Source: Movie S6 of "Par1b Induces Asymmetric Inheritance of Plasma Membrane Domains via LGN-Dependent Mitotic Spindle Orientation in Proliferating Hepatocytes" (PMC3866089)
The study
The authors ask how the direction of cell division relates to cell polarity in liver cells (hepatocytes), using rodent liver tissue and cultured cell lines, and what the polarity protein Par1b and the spindle-orienting protein LGN do in it.

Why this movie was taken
MDCK cells are a kidney line widely used as a model of simple epithelium. Earlier work had shown that overexpressing Par1b gives them a liver-like type of polarity. Living cells were filmed by time-lapse confocal microscopy. Left panel: control MDCK cells; middle and right panels: MDCK cells overexpressing Par1b. Green is gp135-GFP, a marker of the apical (lumen-facing) plasma membrane; red is chromatin, labelled with the DNA dye DRAQ5. One frame every 10 min; the printed clock runs from 0 to 190 min. Each panel has a scale bar, but its length is not stated for the movie (related figure stills give 5 µm). Whether single planes or projections are shown is not stated.

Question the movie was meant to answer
When control and Par1b-overexpressing cells divide, what happens to the membrane marked by gp135-GFP, and where is it relative to the daughter cells?

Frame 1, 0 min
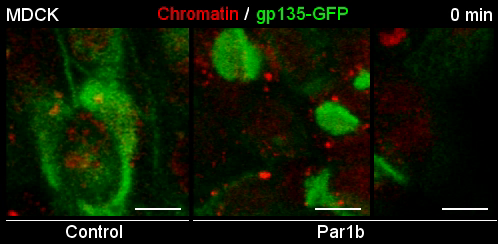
MDCK cells normally build a columnar polarity: gp135 (podocalyxin), a sialomucin, is sorted to the free apical surface, while the lateral membranes adhere to neighbours. Such cells usually divide with the spindle parallel to the sheet, so both daughters inherit apical surface. Hepatocytes instead form small lumens, bile canaliculi, within their lateral contacts, and earlier work showed that the kinase Par1b pushes MDCK cells toward that arrangement. The movie asks how a dividing cell hands on its apical membrane in each case, a question of spindle orientation, in which LGN acts by anchoring dynein-pulling machinery at the cortex.

At the start, the control cell carries gp135 as a broad, nearly continuous band around its perimeter, thickest at one end, as expected if the optical section cuts a domed apical surface. The Par1b cells concentrate gp135 in compact, separate patches and, in the second example, a short strip beside a nucleus; these are probably lateral lumens, though one plane cannot prove it. Chromatin in the cells to follow is faint and spread out, patchy in the control, with no metaphase plate visible, so they appear to be in interphase or at most early prophase. A compact, bright chromatin mass near the second Par1b cell could be mitotic or dying.

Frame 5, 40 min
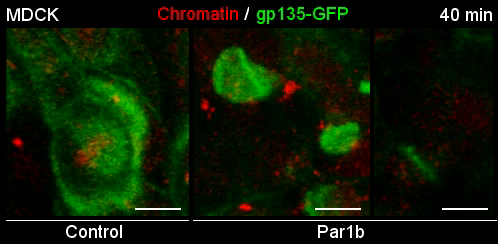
The control cell is entering mitosis: its scattered chromatin breaks into clumps by 30 min and gathers by 40 min into a short oblique bar, probably a prometaphase mass or an early metaphase plate. Compaction of this kind normally follows condensin loading and microtubule capture of kinetochores. As the cell also becomes rounder, gp135 stays as a band around its perimeter, so the apical marker has not been dispersed. A gp135 haze fills the area around the chromatin from 10 min, before the bar forms, and roughly doubles by 40 min; it could be intracellular membrane or part of the domed apical surface caught in the section.

Neither Par1b cell shows condensed chromosomes yet. In the first, the gp135 patches persist as separate, probably luminal domains, while bright DNA fragments beside one gather by 20 to 30 min into a clump, more like a dying cell's remains than a plate. In the second, the gp135 strip and the nucleus beside it both weaken after 20 min, the strip's visible area falling to about half. Two unrelated structures fading together point to a shift of the section rather than loss of apical membrane. The nearby compact mass disappears by 30 min without visibly dividing, so its identity stays unresolved.

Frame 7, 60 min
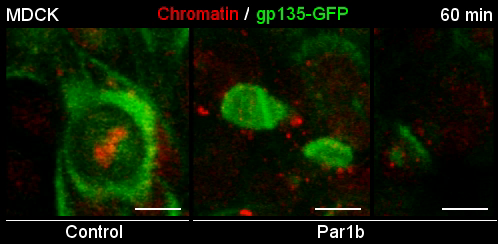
The control cell has reached metaphase or is very close to it: its chromatin straightens into a narrow bar by 50 min, then becomes brighter and thicker and turns slightly by 60 min, still undivided. The plate is seen roughly edge-on, so the spindle, though unlabelled, probably lies near the imaging plane. In other cells, the spindle checkpoint holds this stage until kinetochores are properly attached. The cell body is now clearly round inside its gp135 band, which remains thickest along one side, so apical membrane identity persists through mitosis. The gp135 haze around the chromosomes thins, either because internal membrane clears or because the rounding cell shifts in the section.

The Par1b cells still show no plate. In the first, the gp135 domains stay compact while moving closer together, and one flattens, perhaps as neighbouring cells press on a deformable lumen. The nearby DNA clump does not form two sets, which favours debris. In the second, the gp135 strip is faintest at 50 min and recovers by 60 min only to about its 40-minute level. A strip that returns in the same place was probably out of the section rather than dismantled; the DNA-positive specks beside it remain ambiguous.

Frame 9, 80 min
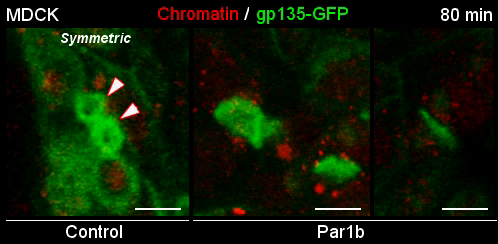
The control cell segregates its chromosomes and divides within 20 min. By 70 min the metaphase bar has become two chromatin masses at opposite ends of an elongated cell, separated at roughly 70° to the plate seen at 60 min, so the spindle lies near the imaging plane and may have turned a little before or during anaphase. After cohesin cleavage, shortening kinetochore fibres and spindle elongation normally drive this movement. The thick gp135 band runs alongside the spindle axis, so a furrow between the chromatin sets would bisect the apical domain.

By 80 min gp135 is concentrated in two adjoining rings between the daughter nuclei, marked "Symmetric" by the authors, consistent with each daughter inheriting apical membrane. The hollow rings may be apical caps or protrusions cut in cross-section. Both daughters' chromatin is dimmer and more diffuse than at 70 min, to a similar degree, suggesting re-forming nuclei; one sits in a clear gp135-poor zone.

The Par1b cells still show no clear plate or separating chromosomes. Their gp135 domains remain compact, though the larger one becomes more angular and the strip sharper, perhaps from cell rearrangement or focus.

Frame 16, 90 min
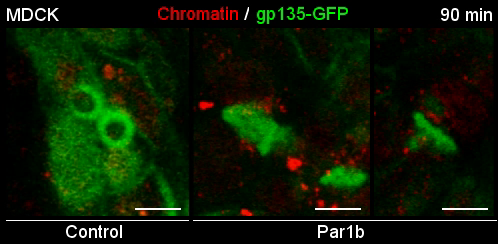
The control daughters keep their gp135-marked membrane as two matched domains after division. Between 80 and 90 min both rings open into rounder, wider-cored profiles with sharper walls, still touching each other. That fits two bulging apical caps, one per daughter, rounding up as cortical tension relaxes after cytokinesis. However, the gp135 haze over the neighbouring cell also becomes more even, and the lower daughter's chromatin, previously set in a clear gp135-poor zone, is now dim beneath haze. The section may therefore have moved nearer the apical surface, which could account for some of the apparent opening. Completed abscission cannot be judged, because the midbody is unlabelled.

The Par1b cells still show no metaphase plate or paired chromatin sets. In the first, the larger gp135 domain tapers but stays compact. In the second, the strip broadens and gains a side lobe, perhaps a lateral lumen widening or branching, or a different part of it entering the section.

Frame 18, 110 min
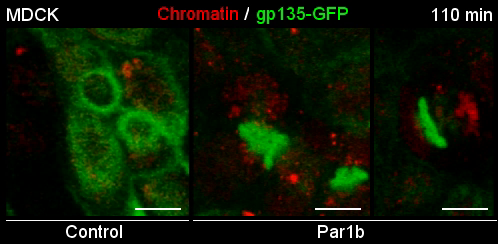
The second Par1b cell is entering mitosis. Its nucleus, still diffuse at 100 min, has condensed by 110 min into an irregular, elongated chromatin mass within a rounder cell outline, most likely prometaphase. The gp135 strip stays intact to one side of the chromosomes, with faint DNA signal beyond it that may be a neighbour's nucleus, as expected for a lumen shared across a lateral contact. The strip bows slightly, perhaps pressed by the rounding cell. The chromatin runs roughly parallel to it; a plate fixed at this angle would point the spindle toward the lumen, but chromosomes can still rotate. The strip's side lobe at 90 min did not last, so branching is unlikely.

In the first Par1b cell, nuclear signal beside the compact gp135 domain becomes coarser, possibly early condensation or a focus change.

The control daughters each retain a gp135 ring. One widens by about a third between 90 and 110 min with little change in wall thickness; its sister's widens by 100 min, then blurs and regains haze in its core. Spreading apical caps would do this, though a different level through domes would look similar.

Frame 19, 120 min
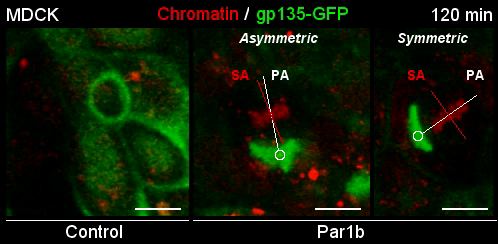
Both Par1b cells now align their chromosomes into plates, at opposite angles to their lumens. In the first, the coarse nuclear signal at 110 min was early condensation: within 10 min it becomes a bar broadside to the gp135 domain. The authors' lines, presumably spindle axis (SA) and polarity axis through the lumen (PA), nearly coincide, so one pole faces the lumen. Cleavage here should leave gp135 with one daughter, hence "Asymmetric", though division has yet to occur.

In the second, chromatin that lay roughly parallel to the strip now points toward it, so the earlier orientation was provisional. The chromosomes have turned or congressed into a new arrangement, and the inferred spindle runs alongside the lumen, predicting a shared domain. Cortical LGN–dynein pulling could set either angle, but neither is labelled.

Both gp135 domains stay compact. One control daughter keeps its ring; the other's gives way to a broader gp135 outline, through spreading or a focus shift.

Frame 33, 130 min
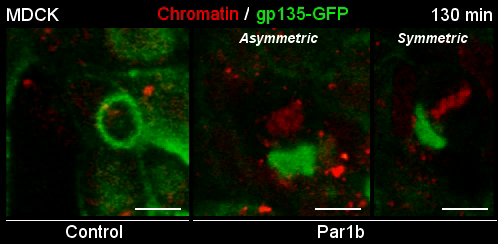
The second Par1b cell settles into metaphase: its chromosomes tighten from a loose, uneven bar into a straight, compact plate, still with one end pointing at the gp135 strip. The inferred spindle therefore still lies alongside the lumen, and a furrow in the plane of this plate would meet the strip, perhaps nearer one end than its middle. The strip curves but stays intact. A faint elongated nucleus beyond it strengthens the case for a lumen shared with a neighbour.

The first Par1b cell has not separated its chromosomes. Its bar becomes a broader, rounder mass beside the gp135 domain, probably because the plate tilts and is seen more face-on, or because chromosomes are still congressing; early anaphase viewed obliquely is less likely. The spindle axis drawn at 120 min may thus not be final. The gp135 domain becomes blockier but stays on the same side of the chromosomes.

One control daughter keeps its gp135 ring; its sister's outline can no longer be followed reliably in this section.

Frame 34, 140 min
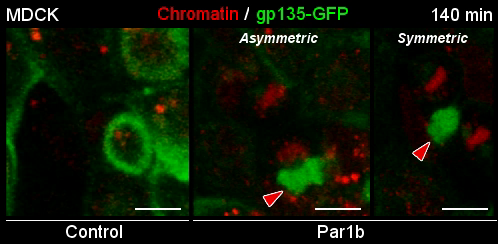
Both Par1b cells separate their chromosomes within this 10-minute interval, and they place their apical membrane differently. In the first, two chromatin sets lie along a line leading to the gp135 domain: one abuts it, while its sister has moved to the far side. This supports the spindle axis drawn at 120 min, so the broad mass at 130 min was not a lasting reorientation. A furrow between the sets would leave the lumen with the near daughter; the far one would probably have to build apical membrane anew.

In the second, two parallel bars flank the gp135 domain, as the plate angle predicted. The strip has rounded into a compact oval near the midzone, probably because the ingressing furrow draws lumenal membrane inward, though a changed section could contribute. Each daughter could thus border the lumen. Neither domain disperses; the furrow and abscission are unlabelled.

The control daughter keeps its gp135 ring, with a slightly thicker wall.

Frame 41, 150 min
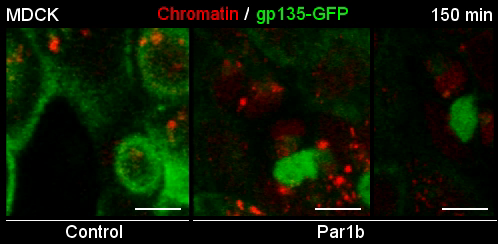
Both Par1b cells have moved from anaphase into telophase: within 10 minutes their dense chromatin bars become rounder, dimmer masses, as expected when chromosomes decondense and nuclear envelopes re-form.

In the first, the far daughter's nucleus remains well separated from the gp135 domain. Its sister stays on the lumen side but is set back slightly, with hazy signal between nucleus and lumen, perhaps as the daughters relax after anaphase. The domain becomes smoother and stays undivided, supporting one-sided inheritance, although the membrane boundaries are not visible.

In the second, the daughters still flank the gp135 domain, though one is now cut off by the image edge. The domain lengthens into a pointed oval between them, while the dimmer neighbouring nucleus curves along a third side. The lumen is thus probably reshaped by the meeting of three cells rather than two, although a shifted section is also possible. Access for both daughters remains plausible.

The control daughter's ring keeps its diameter, but its wall becomes broader and more blurred and gp135 haze fills its core, consistent with a different level through its apical dome.

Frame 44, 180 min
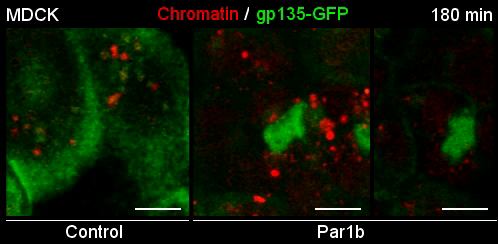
The Par1b daughters finish leaving mitosis and keep their gp135 domains as compact lumens. Their nuclei dim steadily to about the level of interphase neighbours by 180 min. Because those neighbours change less, decondensation explains this better than focus alone.

In the first, the domain stays in one piece but becomes longer and more angular, drawing out a blunt arm at one end, probably as neighbouring cells pull or press on it. The near daughter's nucleus remains beside it. No second gp135 domain appears near the far daughter's nucleus, which is only faint by 180 min; this still supports one-sided inheritance.

In the second, both daughter nuclei remain on opposite sides of the lumen at 160 and 170 min, and the neighbour's curved nucleus lies along a third side. Faint gp135 lines, probably plasma membrane, enclose one daughter and end on the lumen: one is its outer border, the other separates it from the neighbour. That daughter therefore borders the lumen, and its sister very probably does too, making a three-cell rosette around one apical space. By 180 min the sister is a faint sliver at the image edge, and the lumen has lost its pointed outline.

The control daughter's ring fills with gp135 by 160 min, as a section grazing its apical dome would show, then leaves the drifting field. Its later fate cannot be followed.

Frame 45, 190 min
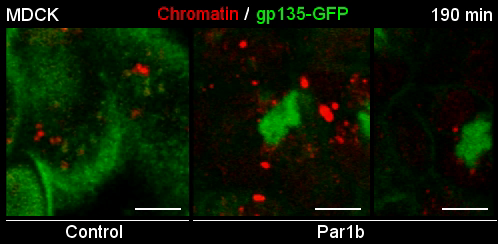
The Par1b cells end the movie in interphase-like state, with gp135 still gathered in one compact lumen per example. In the first, the blunt arm drawn out by 180 min persists and the domain stays just as elongated, so this is a lasting change in lumen shape over these minutes rather than a flicker, though nothing shows whether a branch is forming. The far daughter's nucleus can no longer be picked out and no new gp135 domain appears in its former area. Less than an hour after anaphase, that is too soon to tell whether it will build one. One-sided inheritance therefore rests mainly on the geometry of anaphase and telophase.

In the second, one daughter's rounded nucleus remains beside the lumen, and the neighbour's nucleus still lies along another side. Thin gp135-positive outlines, probably plasma membrane, separate these two cells from each other at the lumen and from a cell farther away. The lumen now reaches the image edge, so the place where the sister last lay is outside the field. Her absence is a limit of the view, not evidence that she lost the lumen.

The control field now holds other cells, with broad gp135 bands and sharper edges where they meet. The small, scattered DNA-dye specks look more like debris or trapped dye than nuclei. Control daughters cannot be compared with Par1b daughters at this late stage.

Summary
Epithelial cells must pass on apical membrane when they divide, and the spindle's angle to that membrane influences who receives it. The control MDCK cell begins with gp135 in a broad perimeter band, condenses its chromosomes by 40 min, reaches metaphase around 60 min and separates them by 70 min. By 80 min gp135 forms two adjoining rings between the daughter nuclei, probably one apical cap each. One ring widens until about 120 min, then changes little in diameter, and remains traceable to about 160 min before leaving the field.

The Par1b cells instead hold gp135 in compact, probably lateral lumens, as in hepatocytes. Both form plates by 120 min and separate chromosomes between 130 and 140 min, along axes within a few degrees of those implied by the 120-minute plates. One spindle points at its lumen, leaving it beside one chromatin set; the other runs alongside, leaving the lumen between both sets, with a neighbour's nucleus on a third side. Both are in telophase by 150 min and look interphase-like by 190 min, with lumens still compact. In epithelia, LGN and NuMA recruit dynein to pull on the spindle (PMC6525239), which could set these angles, but the movie shows none of these proteins.

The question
The membrane marked by gp135 persists through division in all three cells, but its placement differs. In the control, it forms two matched domains, marked symmetric (80 min). In Par1b cells it stays a single lumen, beside one chromatin set in the asymmetric example and between both in the symmetric one (spindle angles at 120 min, placement at 140 min). In the symmetric example both daughter nuclei still flank the lumen at 170 min, and membrane lines ending on it show that at least one daughter borders it. Par1b cells can therefore divide either way.

The movie answers the question partly. Placement at anaphase is clear, but inheritance is partly inferred, because most daughter boundaries are faint or invisible and not all daughters stay in view. With three divisions, it cannot show how often each outcome occurs or that Par1b causes it.

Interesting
1. The lumen of the symmetric Par1b cell changes from a strip (130 min) to an oval midway between the chromatin sets (140 min), and lies nearer the spindle axis. The furrow may pull lumenal membrane inward, as a shared lumen would require; in a WIF-B9 liver-line movie of the same study, two daughters and a neighbour also surround one lumen after such a division. Confidence is moderate, since a focus shift could contribute. Test: z-stacks with labelled myosin II and tight junctions, with and without furrow inhibition.

2. In that same cell, chromatin lies roughly parallel to the lumen at 110 min but points toward it at 120 min, and the angle then holds into anaphase. The spindle may rotate before settling, or chromosomes may simply congress. Confidence is low at 10-min intervals. Test: fast imaging of labelled tubulin and centrosomes, with LGN depletion.

3. The far daughter of the asymmetric Par1b division shows no new gp135 domain near its last visible position by 190 min, 50 min after anaphase was first seen. This may simply be too early: in a HepG2 movie of the same study, a new apical domain appears between daughters about 2 h after furrowing. Confidence is low, because the nucleus is lost and other planes are unseen. Test: membrane-labelled cells tracked in three dimensions for many hours, with Rab11 following new apical delivery.

